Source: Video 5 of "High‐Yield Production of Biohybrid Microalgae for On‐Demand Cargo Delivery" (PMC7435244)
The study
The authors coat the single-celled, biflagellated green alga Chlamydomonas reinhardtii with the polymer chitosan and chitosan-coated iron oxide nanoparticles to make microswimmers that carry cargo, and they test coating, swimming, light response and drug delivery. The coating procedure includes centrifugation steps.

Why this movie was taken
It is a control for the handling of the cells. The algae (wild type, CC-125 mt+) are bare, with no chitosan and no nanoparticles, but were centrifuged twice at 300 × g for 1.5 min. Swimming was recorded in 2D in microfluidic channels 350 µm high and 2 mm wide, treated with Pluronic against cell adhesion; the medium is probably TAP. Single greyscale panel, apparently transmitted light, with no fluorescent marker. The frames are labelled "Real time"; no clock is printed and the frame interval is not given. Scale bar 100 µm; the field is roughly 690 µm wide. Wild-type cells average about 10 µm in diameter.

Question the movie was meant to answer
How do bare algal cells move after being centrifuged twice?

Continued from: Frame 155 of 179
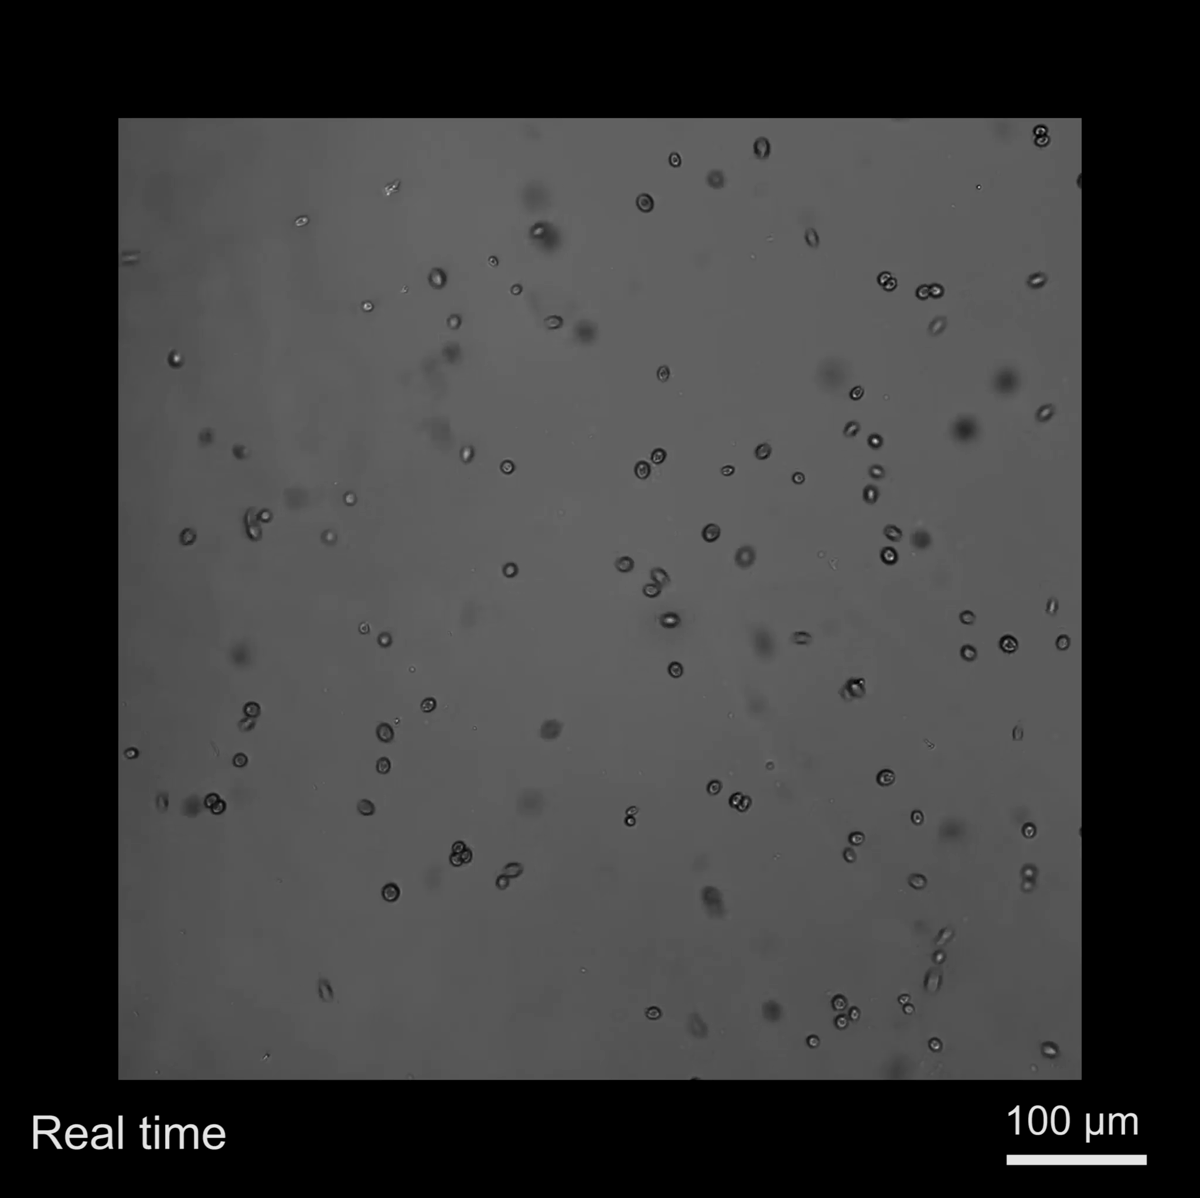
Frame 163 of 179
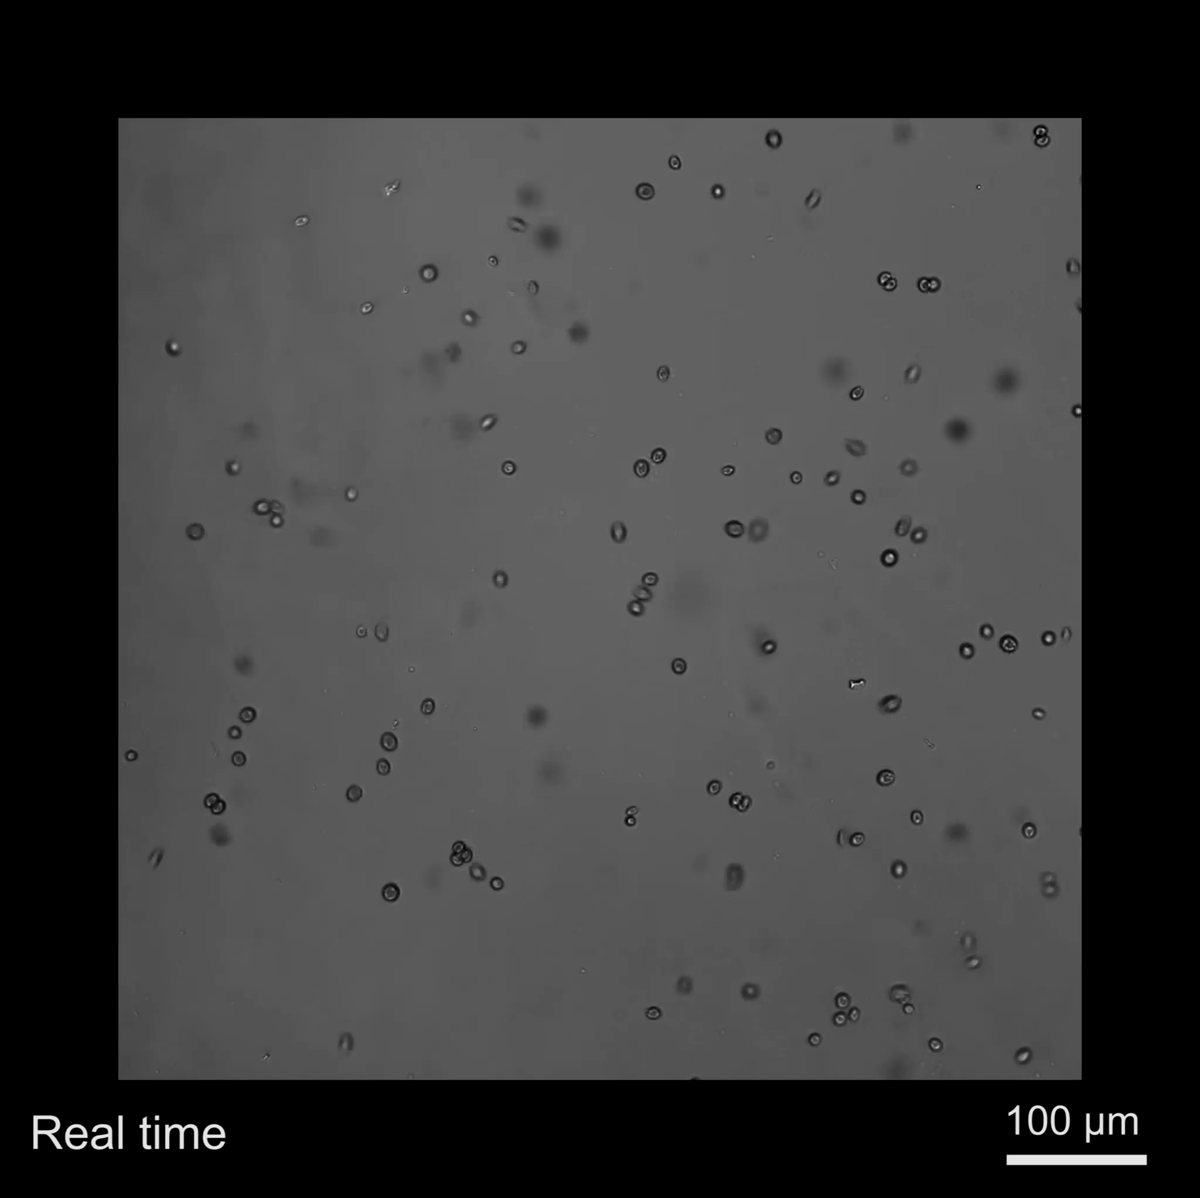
The lined-up cells from last note disperse as independent swimmers. One covers about 38 µm, the others roughly 9–23 µm, on differing headings, so that line was a chance arrangement.

The rotor keeps its pace: its outer cell swings about 175° in eight frames in one continuous sense, around a partner shifting about 8 µm. A free cell swims in about 25 µm alongside, making three bodies in a row, but nothing shows yet that it has attached. Elsewhere one cell moves about 14 µm round a virtually fixed cell, swinging through about 70° at nearly constant spacing. It could be held to it, but a swimmer skirting its neighbour would look the same, so attachment is open.

Near the compact trio, one cell crosses its nearly still neighbour, travelling about 25 µm. Another swimmer goes from a sideways oval to round while its in-plane progress slows, probably by pitching into depth. The compact trio stays fixed; motility is still partial but undiminished.

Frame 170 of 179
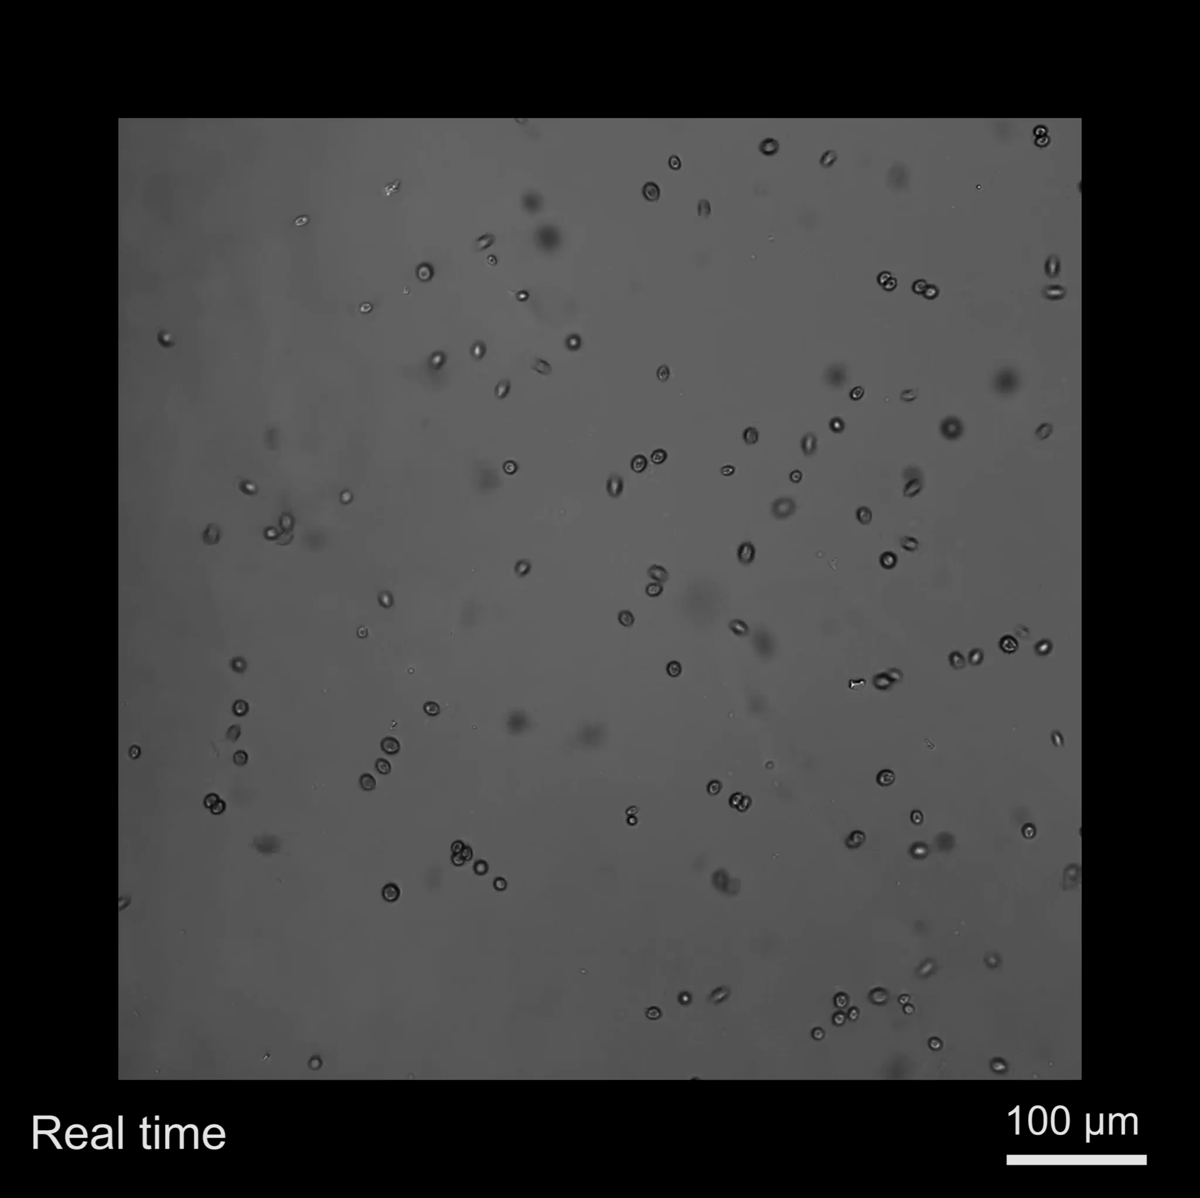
The rotor's outer cell keeps generating torque, swinging about 165° in seven frames in its usual sense around a partner shifting about 8 µm. The free cell alongside does not join the rotation: it moves off by about 10 µm, ending roughly 28 µm from the pivot, so it was not firmly attached.

Other swimmers also resolve close encounters. Two neighbours diverge, one by about 20 µm and the other by 24 µm, to end some 42 µm apart. Another swimmer passes over or under a still cell without displacing it, being almost hidden before starting to emerge.

An apparent single cell shows a second body, and both move on together, so this is probably a pair that tips out of the viewing axis. The motile trio advances about 15 µm.

The fastest free cells cover about 31 µm while the compact trio and several pairs stay fixed: flagellar propulsion remains partial across the population but undiminished.

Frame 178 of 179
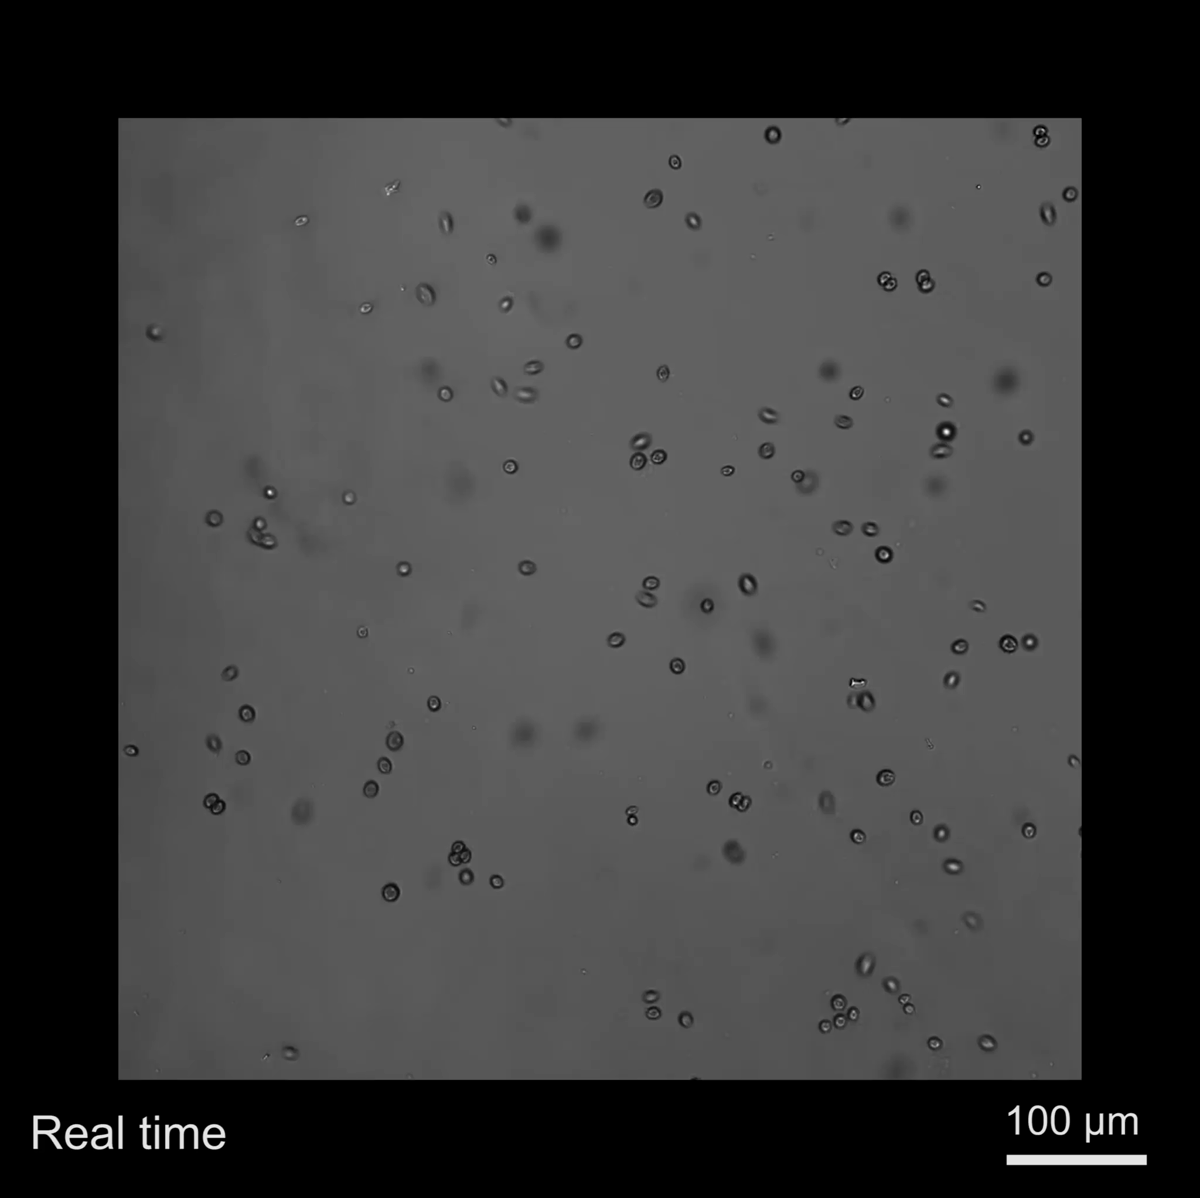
The swimmers still steer past their neighbours and keep pace to the end, one skirting a still couple by about 38 µm. The swimmer that had almost hidden a still cell now ends about 34 µm from it. Two others cross and part to about 25 µm, so neither was a stuck pair. Another cell shortens its steps as it turns from oval to round, best explained by pitching into depth rather than failing flagella.

The rotor's outer cell swings about 180° in its usual sense around a partner shifting about 6 µm, while the motile trio advances about 14 µm together. The compact trio stays fixed.

Two gentle spins therefore left many cells with working flagella and no visible loss of drive during the clip. The still cells are no small minority: they make up roughly 40–60% of those in sharp focus, depending on how strictly stillness is judged. This clip alone cannot blame them on centrifugation, and absolute speed needs the frame interval.

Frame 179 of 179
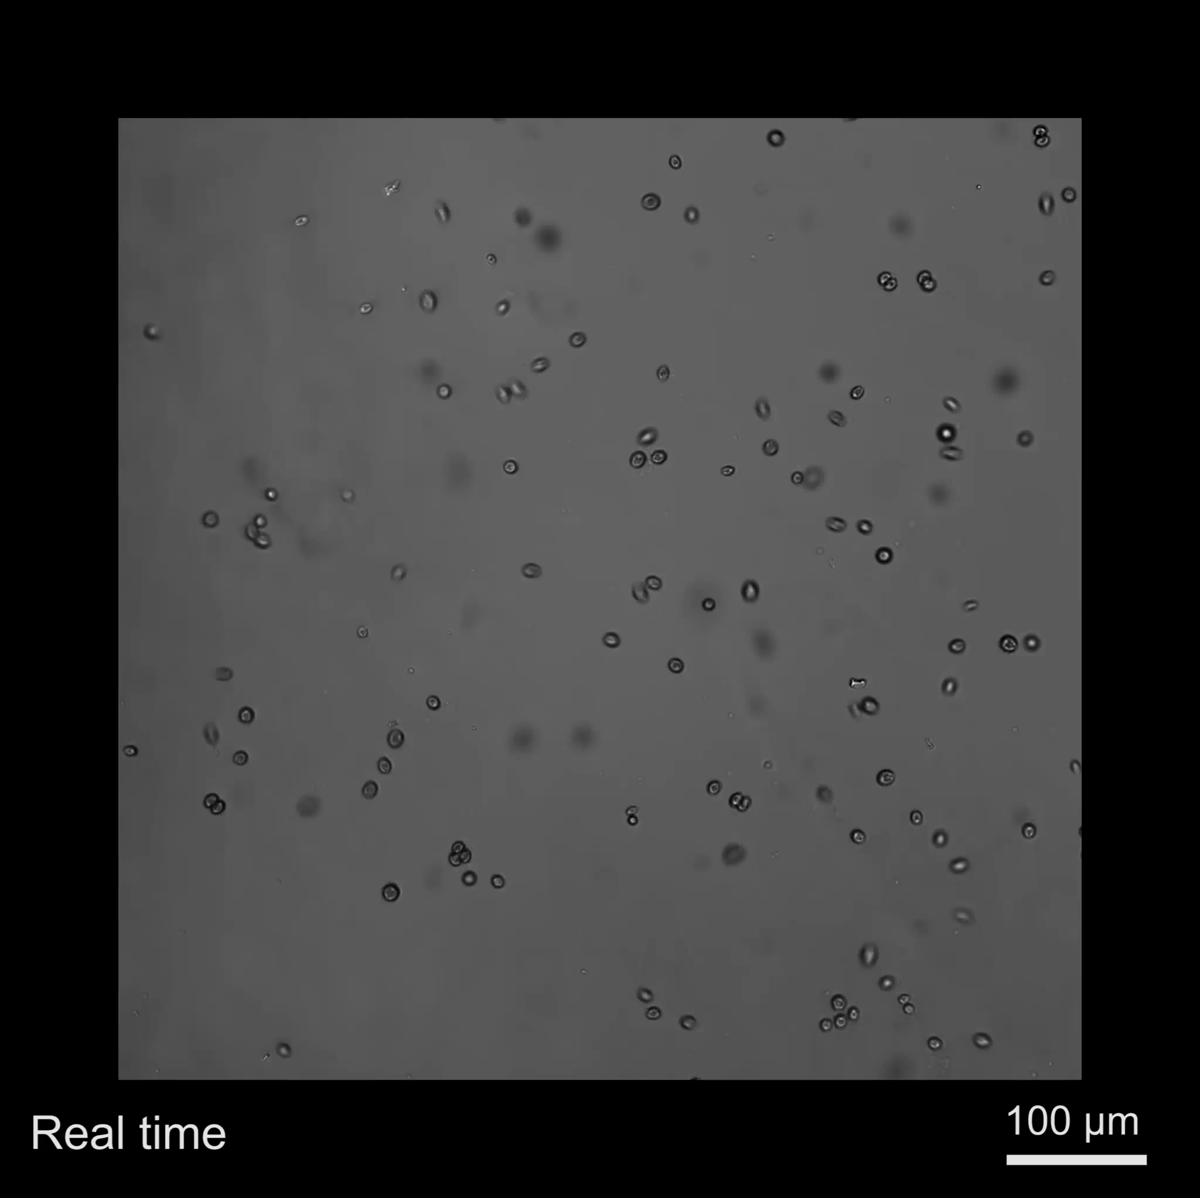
The swimmers hold the same pace through the final step of the clip. Several free cells advance about 6–8 µm and look faster than the 5 µm or so per frame averaged before, but the file repeats every third frame, so this step is one recorded image and equals about 1.5 file frames. Counted that way earlier strides were just as long: the eight quickest cells averaged 7–9 µm per recorded image throughout and about 8 µm here. Propulsion therefore shows no unevenness at this resolution. One swimmer's long axis swings by roughly 50° while it advances about 6 µm, and another goes from oval to nearly round, both consistent with rolling or pitching bodies.

The rotor's outer cell turns about 30°, close to its mean of 34° per recorded image, so its torque is steady. Two free swimmers close from about 20 to 11 µm, with contact unproven. The motile trio moves on by about 3 µm, its usual stride, and the compact trio stays fixed, so partial motility persists to the last frame.

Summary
*Chlamydomonas* swims by beating two anterior flagella, with axonemal dynein turning ATP into bending. The flagella were not resolved here, so I infer beating from self-directed movement. From frames 62 to 179 (no clock; every third file frame repeats the one before), twice-spun bare cells kept swimming on unrelated headings. Tracked swimmers moved about 5 µm per recorded image, the quickest 7–9 µm, with no decline to the last step. Changes from oval to round probably reflect pitching and helical paths, which hide some travel in 2D.

Most chance pairs came apart, but a few persisted. A two-cell rotor turned in one sense about a nearly fixed partner, and a motile trio swam in small loops as one body.

Several dozen bodies, including a compact trio, lie almost where they began: roughly 40–60% of those in sharp focus, depending on the criterion. Adhesion, resting or flagellar loss could each explain them.

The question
The movie answers partly. Bare cells centrifuged twice move by active, three-dimensional, independently steered swimming, and many keep it up without visible slowing. Frames 62–68 first show this. Frames 92–98, where overlapping cells part on nearly opposite headings, argue against a shared current. Frames 155 and 178–179 show the pace maintained.

Motility is mixed, but the still cells are probably not a mark of spinning. The paper's clip of bare cells in TAP (Movie S1), whose caption mentions no such double spin, has a similar still share and similar strides (median about 4.3 µm per recorded image, against 4.8 here). These are single clips at different cell densities, and handling for S1 is not stated, so a small effect could be missed. Absolute speed needs the frame interval: if the file plays at 30 frames per second, the repeats imply 20 recorded images per second and a typical 95 µm/s, near the 90 µm/s reported for CC-125 [PMC7300311]. The motile fraction is biased because cells at other depths are blurred.

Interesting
1. The rotor turns about 34° per recorded image, steadily, for roughly seven and a half turns. From about frame 121 the motile trio repeats a loop some 18 µm across, turning once clockwise per loop of about 27 frames. Attached cells therefore seem to spend steady thrust as torque or circling. I am confident of the motion, less of the cause. At 30 frames per second the rotor would make about two turns a second, close to the 1–2 Hz axial spin of single cells [PMC7617974]; a link is a guess. High-speed flagellar imaging would test it.

2. Some "still" cells creep. One moves about 40 µm towards the lower trio, which itself turns slowly and gains that neighbour by frame 179. Creepers may have weak, unequal or single flagella, or drag along a wall. Fairly sure of the motion, not of the cause. Flagellar counts, with a paralysed mutant for comparison, would help.

3. Dark, blurred cells fall from about 30–40 before frame 100 to about 20 at the end, while sharp bodies rise from about 90 to 110. Swimmers may be gathering at a wall or responding to light. Blurred cells also become fewer in Movie S1, though its sharp count stays level, so this is not clearly due to spinning. Low confidence. Depth-resolved counts under red and blue-green light would distinguish these.

